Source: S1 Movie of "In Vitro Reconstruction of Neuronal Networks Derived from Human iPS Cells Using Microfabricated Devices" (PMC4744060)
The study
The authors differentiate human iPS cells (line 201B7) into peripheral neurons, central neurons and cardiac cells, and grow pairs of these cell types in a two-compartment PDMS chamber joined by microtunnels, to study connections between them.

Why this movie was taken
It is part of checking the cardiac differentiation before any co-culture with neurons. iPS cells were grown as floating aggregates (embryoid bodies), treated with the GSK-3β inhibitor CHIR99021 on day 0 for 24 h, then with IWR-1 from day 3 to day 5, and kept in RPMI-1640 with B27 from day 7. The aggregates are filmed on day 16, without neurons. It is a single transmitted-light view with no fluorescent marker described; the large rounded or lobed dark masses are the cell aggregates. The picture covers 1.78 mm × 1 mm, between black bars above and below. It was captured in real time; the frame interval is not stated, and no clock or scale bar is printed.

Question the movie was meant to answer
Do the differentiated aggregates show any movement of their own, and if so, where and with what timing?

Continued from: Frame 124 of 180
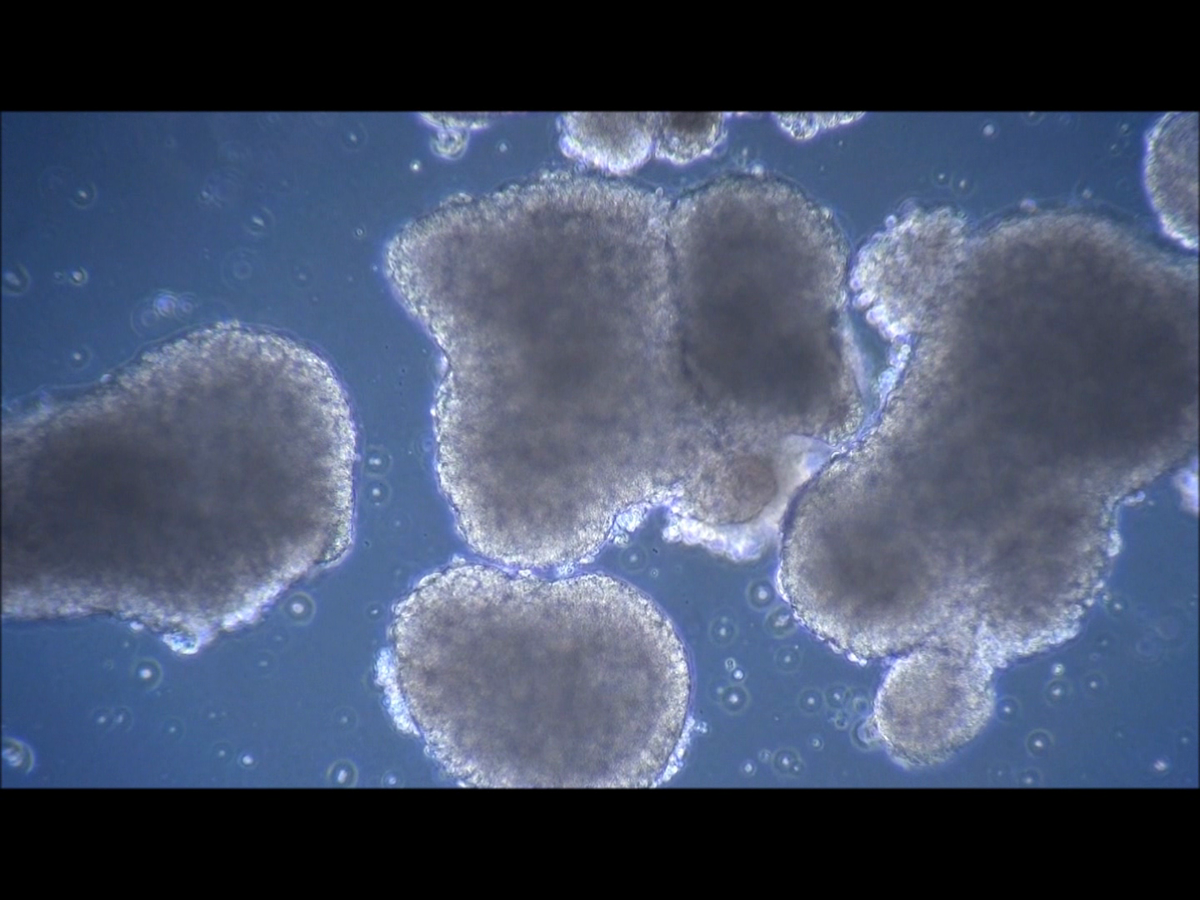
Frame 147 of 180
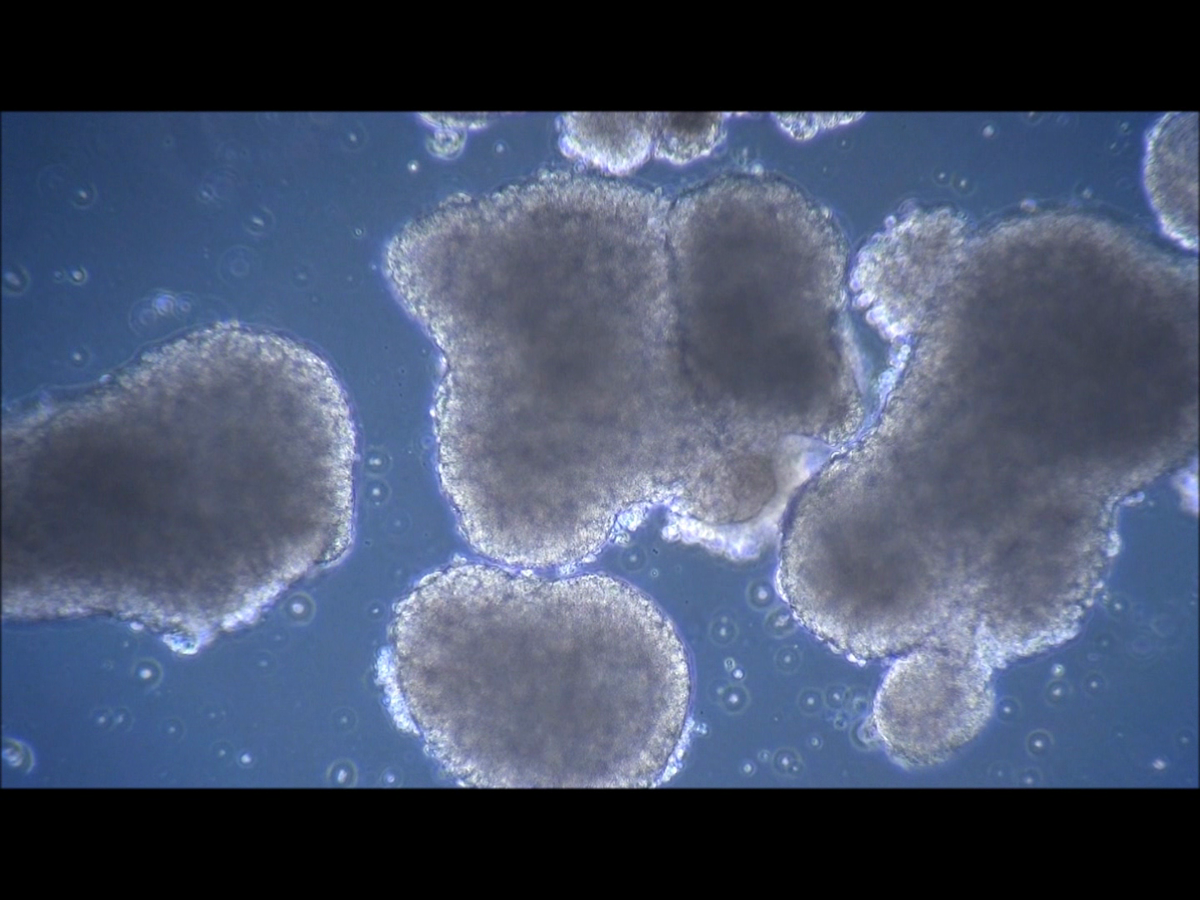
The aggregates settle into a shared rest. The central mass loses the last few micrometres of its displacement at a steadily slowing rate and by frame 147 lies within about 1.5 µm of where it started, so its contraction was a complete out-and-back beat. The large mass with the bud returns fully to rest and stays there, as its steady spacing predicts until about frame 149.

The clipped aggregate makes no stroke near frame 140, when a regular 53-frame rhythm would have brought one, and its margin moves by less than half a micrometre. The rounded aggregate likewise misses a twitch expected near frame 142. Both earlier had two clear events, so their muscle is able to contract; the missed beats suggest irregular pacing, as when drift to threshold slows or an impulse fails to leave a small pacemaking patch. The rounded aggregate had meanwhile been rolled by its neighbour, and stretch can alter excitability, but the clipped one was not touched and paused too. That makes stretch an unlikely common cause.

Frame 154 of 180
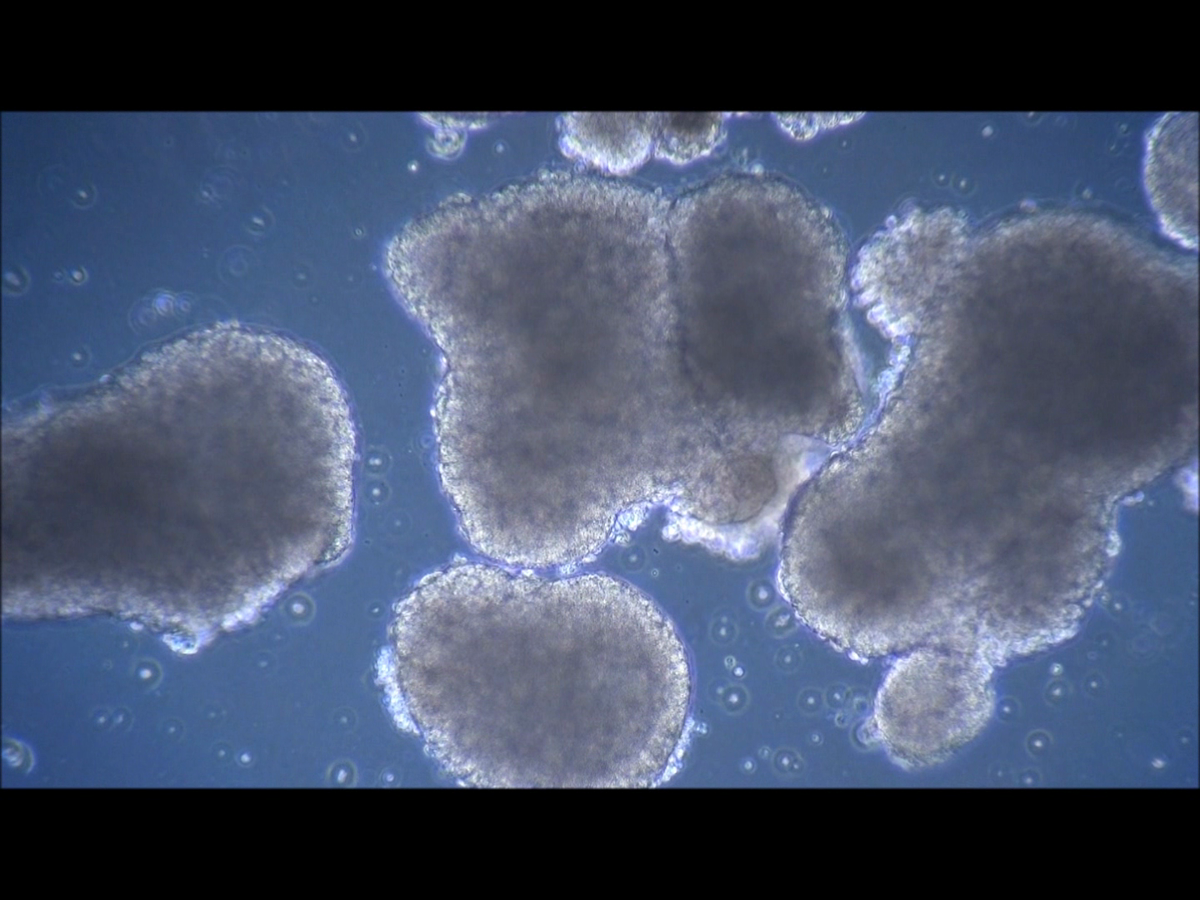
The large mass with the satellite bud beats a fourth time, starting at frame 150, 42 frames after its third onset. Its lower arm narrows as before, the inner rim moving in about 5 µm by frame 153 and the outer rim about 3 µm the other way. The side lobe dips 2 µm toward the arm at frame 151, then reverses and by frame 154 is nearly 3 µm toward the upper end. Four onsets spaced 41, 41 and 42 frames establish a regular rhythm in this aggregate. A single dominant pacemaker, or a well-coupled group that resets together, would give that steadiness, and the unchanged order from arm to side lobe suggests that it lies in or near the lower arm.

This beat also occurs while the central mass is at rest, although the two touch, so neither visibly triggers the other; their overlap near frame 108 was probably chance. The clipped aggregate and the rounded one remain silent.

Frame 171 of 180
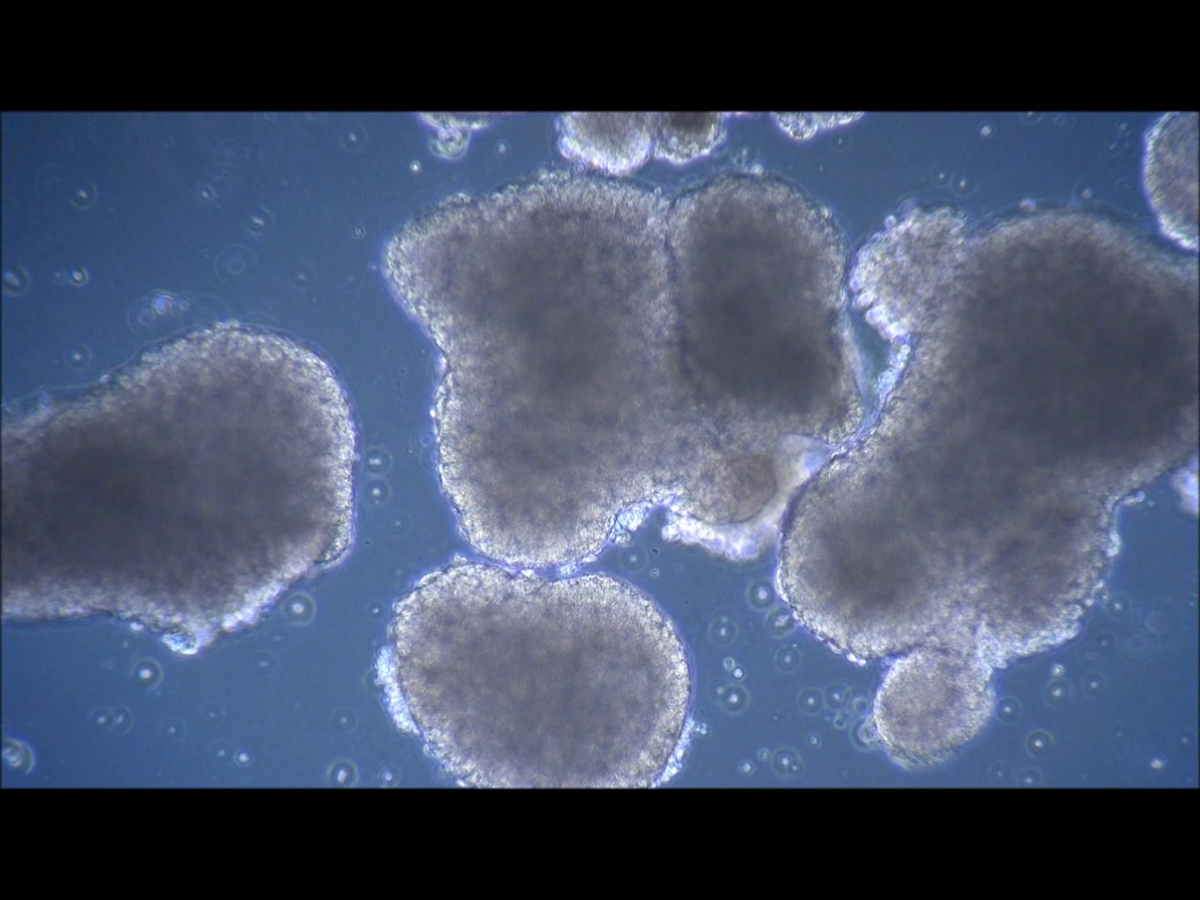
The large mass with the satellite bud completes its fourth beat. Its upper phase peaks near frame 158, with the side lobe about 5 µm toward the upper end and the outer rim and bud drawn 3 to 4 µm, and it relaxes to within about 1 µm of rest by frame 165. Its rims and bud take part, so the muscle is strong enough to deform the whole visible margin.

The upper-border group contracts again from frame 161. Its edges move 5 to 6 µm and draw the small rounded body about 8 µm toward them; by frame 171 they are mostly back. This onset comes 56 frames after the previous one, but nearly a hundred frames separated that one from the stroke under way at the start, so this group either skips beats or paces irregularly. The central mass stays still throughout, which shows that the small body's excursion belongs to the upper group.

The clipped aggregate rests, 84 frames after its second onset, and the rounded aggregate stays silent too.

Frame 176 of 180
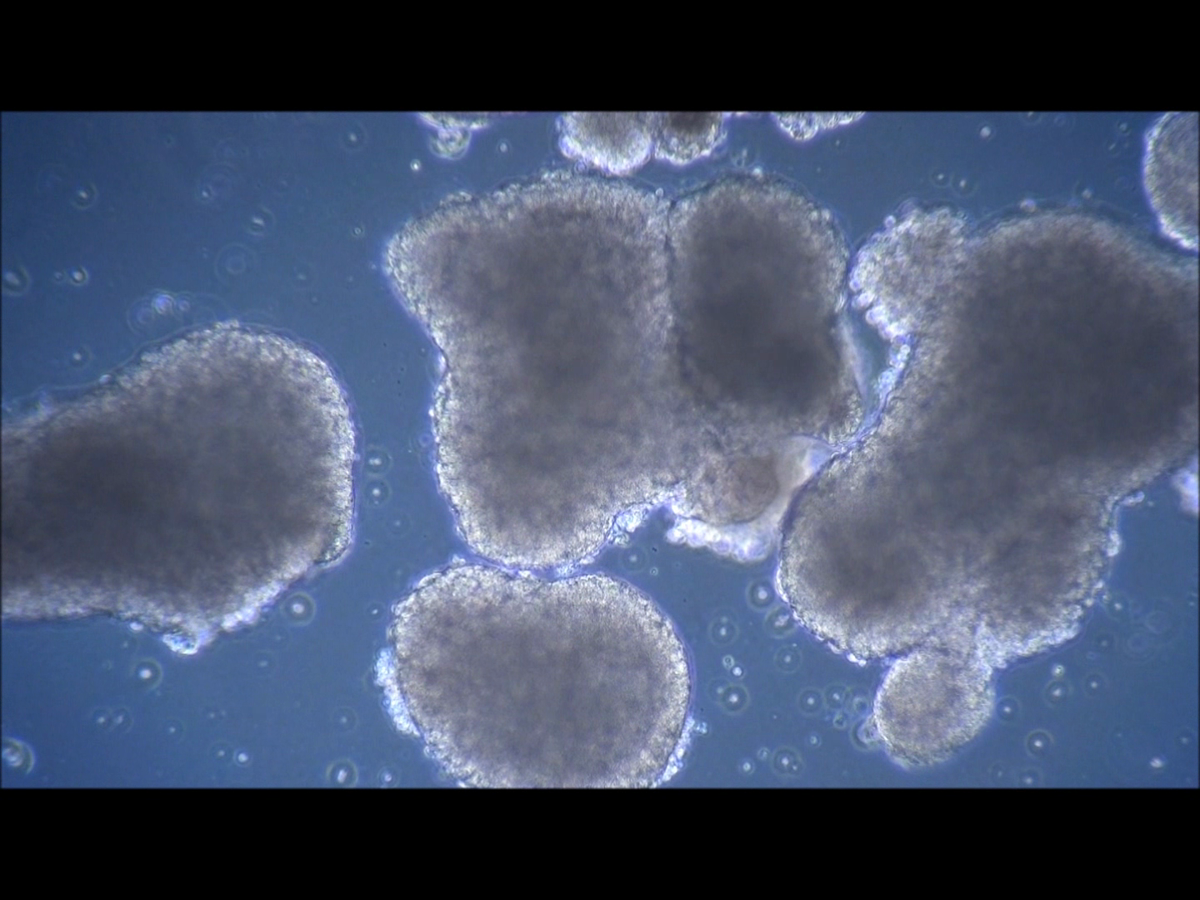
The central mass starts a second contraction, and it begins in the same place as before. From about frame 174 the shed cells under the basal lobe slide toward the large mass, reaching 10 to 12 µm by frame 176, while the main body is nearly still until the last frame. Then the lower main lobe jumps 3 to 4 µm outward, the lower seam drops as far, and the rounded aggregate begins to roll. The shed cells moved toward the large mass at the first contraction too, again two to three frames ahead of the body. This repeated lead makes the neighbourhood of the basal lobe the likeliest starting point, with excitation or tension then spreading to the larger lobes. The lobe's core loses definition as it is carried in depth and sideways.

The onset comes 68 frames after the last one. Neither the large mass with the bud nor the clipped aggregate moves at this time, and the upper-border group has almost relaxed, so the central mass is pacing itself.

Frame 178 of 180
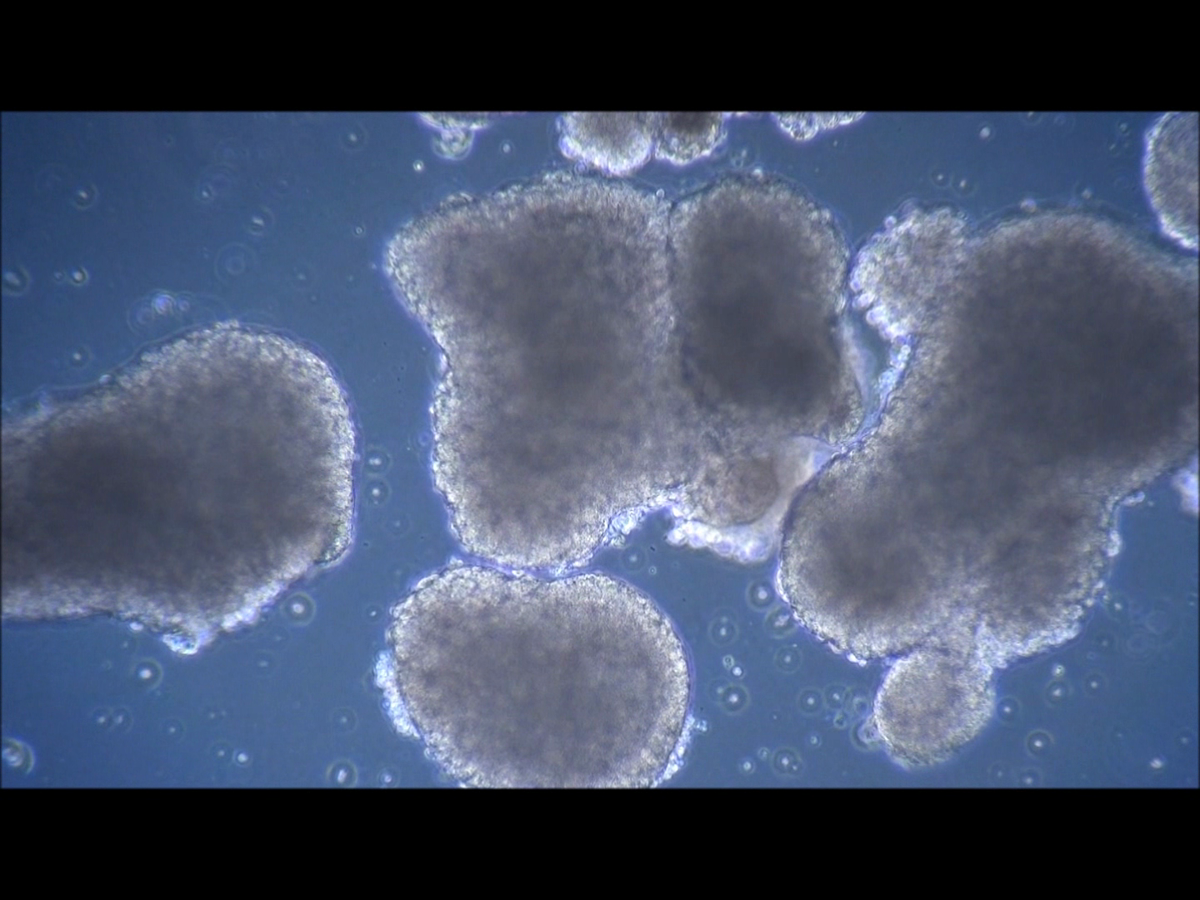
The central mass carries its second contraction through most of its stroke. In two frames its lower main lobe goes from about 4 to 12 µm beyond rest, the lower seam sinks to about 7 µm and the basal lobe moves farther from the main body, so the two lower ends splay apart exactly as they did in the contraction near frame 108. The top edge and upper corner shift 3 to 4 µm toward the seam and the upper seam moves 2 to 3 µm, so the upper half takes part, though less. The nearby particles hold their places. The same sequence, direction and size make contracting heart muscle much the likeliest cause. Tissue squeezed downward and outward suggests shortening in a direction the flat view does not show, for example through the depth of the mass.

The rounded aggregate is again rolled several micrometres by the moving margin. The clipped aggregate and the large mass with the bud show no beat; the latter is not due again for over ten frames.

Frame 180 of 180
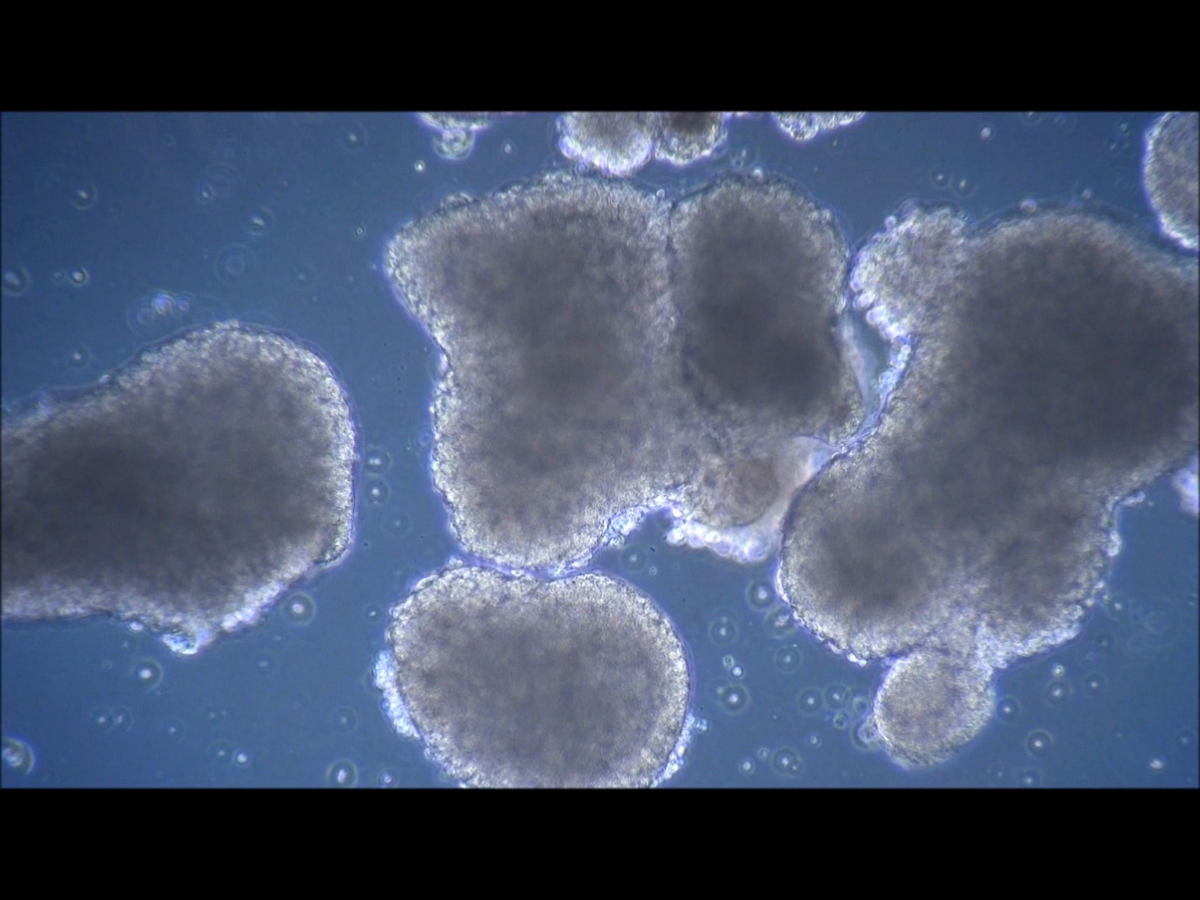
The central mass is near full contraction as the film ends. Its lower main lobe edges from about 12 to 13 µm beyond rest and the lower seam sinks another 1 to 2 µm, while the fast phase is over. This slow approach to a plateau is what the mass did a few frames into its previous contraction, which then held and relaxed fully, so the missing recovery here reflects where the film stops.

The clipped aggregate and the large mass with the bud are at rest, and the rounded aggregate stays rolled by its neighbour. Across the movie, every large aggregate has moved on its own. The large mass beat four times at a regular 41 to 42 frames, always lower arm first. The clipped aggregate beat twice, 53 frames apart, and then fell silent. The central mass contracted before the film opened and twice within it, 68 frames apart. The rounded aggregate twitched weakly twice, and the upper-border group contracted three times. Their timings are unrelated, so they behave as separately paced tissues; muscle identity would still need a cardiac marker.

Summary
Timed Wnt activation and inhibition push iPS cells toward mesoderm and then heart muscle [PMC4264033]. In other pluripotent cultures, the resulting cardiomyocytes drift to threshold, release calcium and shorten, with gap junctions recruiting neighbours. Here, active regions deform whole aggregates by 2 to 14 µm and then relax.

The film opens with the central mass relaxing and an upper-border group contracting. The large mass with the satellite bud beats four times, from frames 26, 67, 108 and 150: its lower arm narrows, then its side lobe and outer rim are drawn toward the upper end, and all recover within about fifteen to twenty frames. The clipped aggregate twists and pushes outward from frames 34 and 87, then stays silent. The central mass contracts from about frames 105 to 108 and 174 to 176. Each time the shed cells beside its basal lobe move first; then its lower ends splay apart. The first of these contractions peaks near frame 115 and has recovered by about frame 147; the second is near full size when the film ends. The rounded aggregate twitches weakly at frames 26 and 84 and is otherwise rolled by the central mass. The upper-border group contracts again from frames 105 and 161.

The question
Yes: the aggregates move by themselves, while nearby particles stay nearly still. Compare frames 24, 28 and 34 for the large mass, 33, 36 and 41 for the clipped aggregate, and 104, 109, 115 and 147 for the central mass. Only the large mass shows an established rhythm, with onsets 41, 41 and 42 frames apart. The clipped aggregate's two onsets lie 53 frames apart and the rounded one's 58, but neither makes the next beat that spacing predicts. The central mass's two onsets lie about 68 frames apart, yet it rested for nearly a hundred frames before the first. The upper group's spacing is also uneven. Onsets sometimes overlap, as near frame 108, but do not do so repeatedly. The unknown frame interval prevents a rate in beats per minute. Repeated, directed, self-reversing strokes make contraction by heart muscle much the likeliest cause, but movement alone does not prove cell identity.

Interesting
First, contraction seems to start at fixed places. In the large mass the lower arm leads in all four beats; in the central mass the region beside the basal lobe leads the main body by two to three frames both times. I am confident of the order and less sure that it reports electrical spread, because tension also travels through soft tissue. Fast calcium or voltage imaging would show where each beat begins.

Second, touching masses keep separate time. The large mass beats three times without the central mass, and the central mass contracts near frame 176 without the large one. In other work, cardiomyocyte spheroids in contact fused into an electrical syncytium within hours [PMC5929561], and compressed pairs could synchronise mechanically [PMC8313529]. Here the contact may be too recent, too small or lined by non-muscle cells. In the study's own calcium film (S2 Movie), a separate small aggregate likewise rises at a different time from its large neighbour. I am confident of the independence and unsure of the cause; pacing one mass while recording both, with connexin-43 staining, would test it.

Third, the rounded aggregate shows how movement can mislead. Its largest displacement, about 6 µm, is passive rolling against the central mass, while its own twitches are under 3 µm. I am fairly confident of the rolling, because its opposite sides move in opposite directions. Separating the aggregates before filming would show its own rhythm.

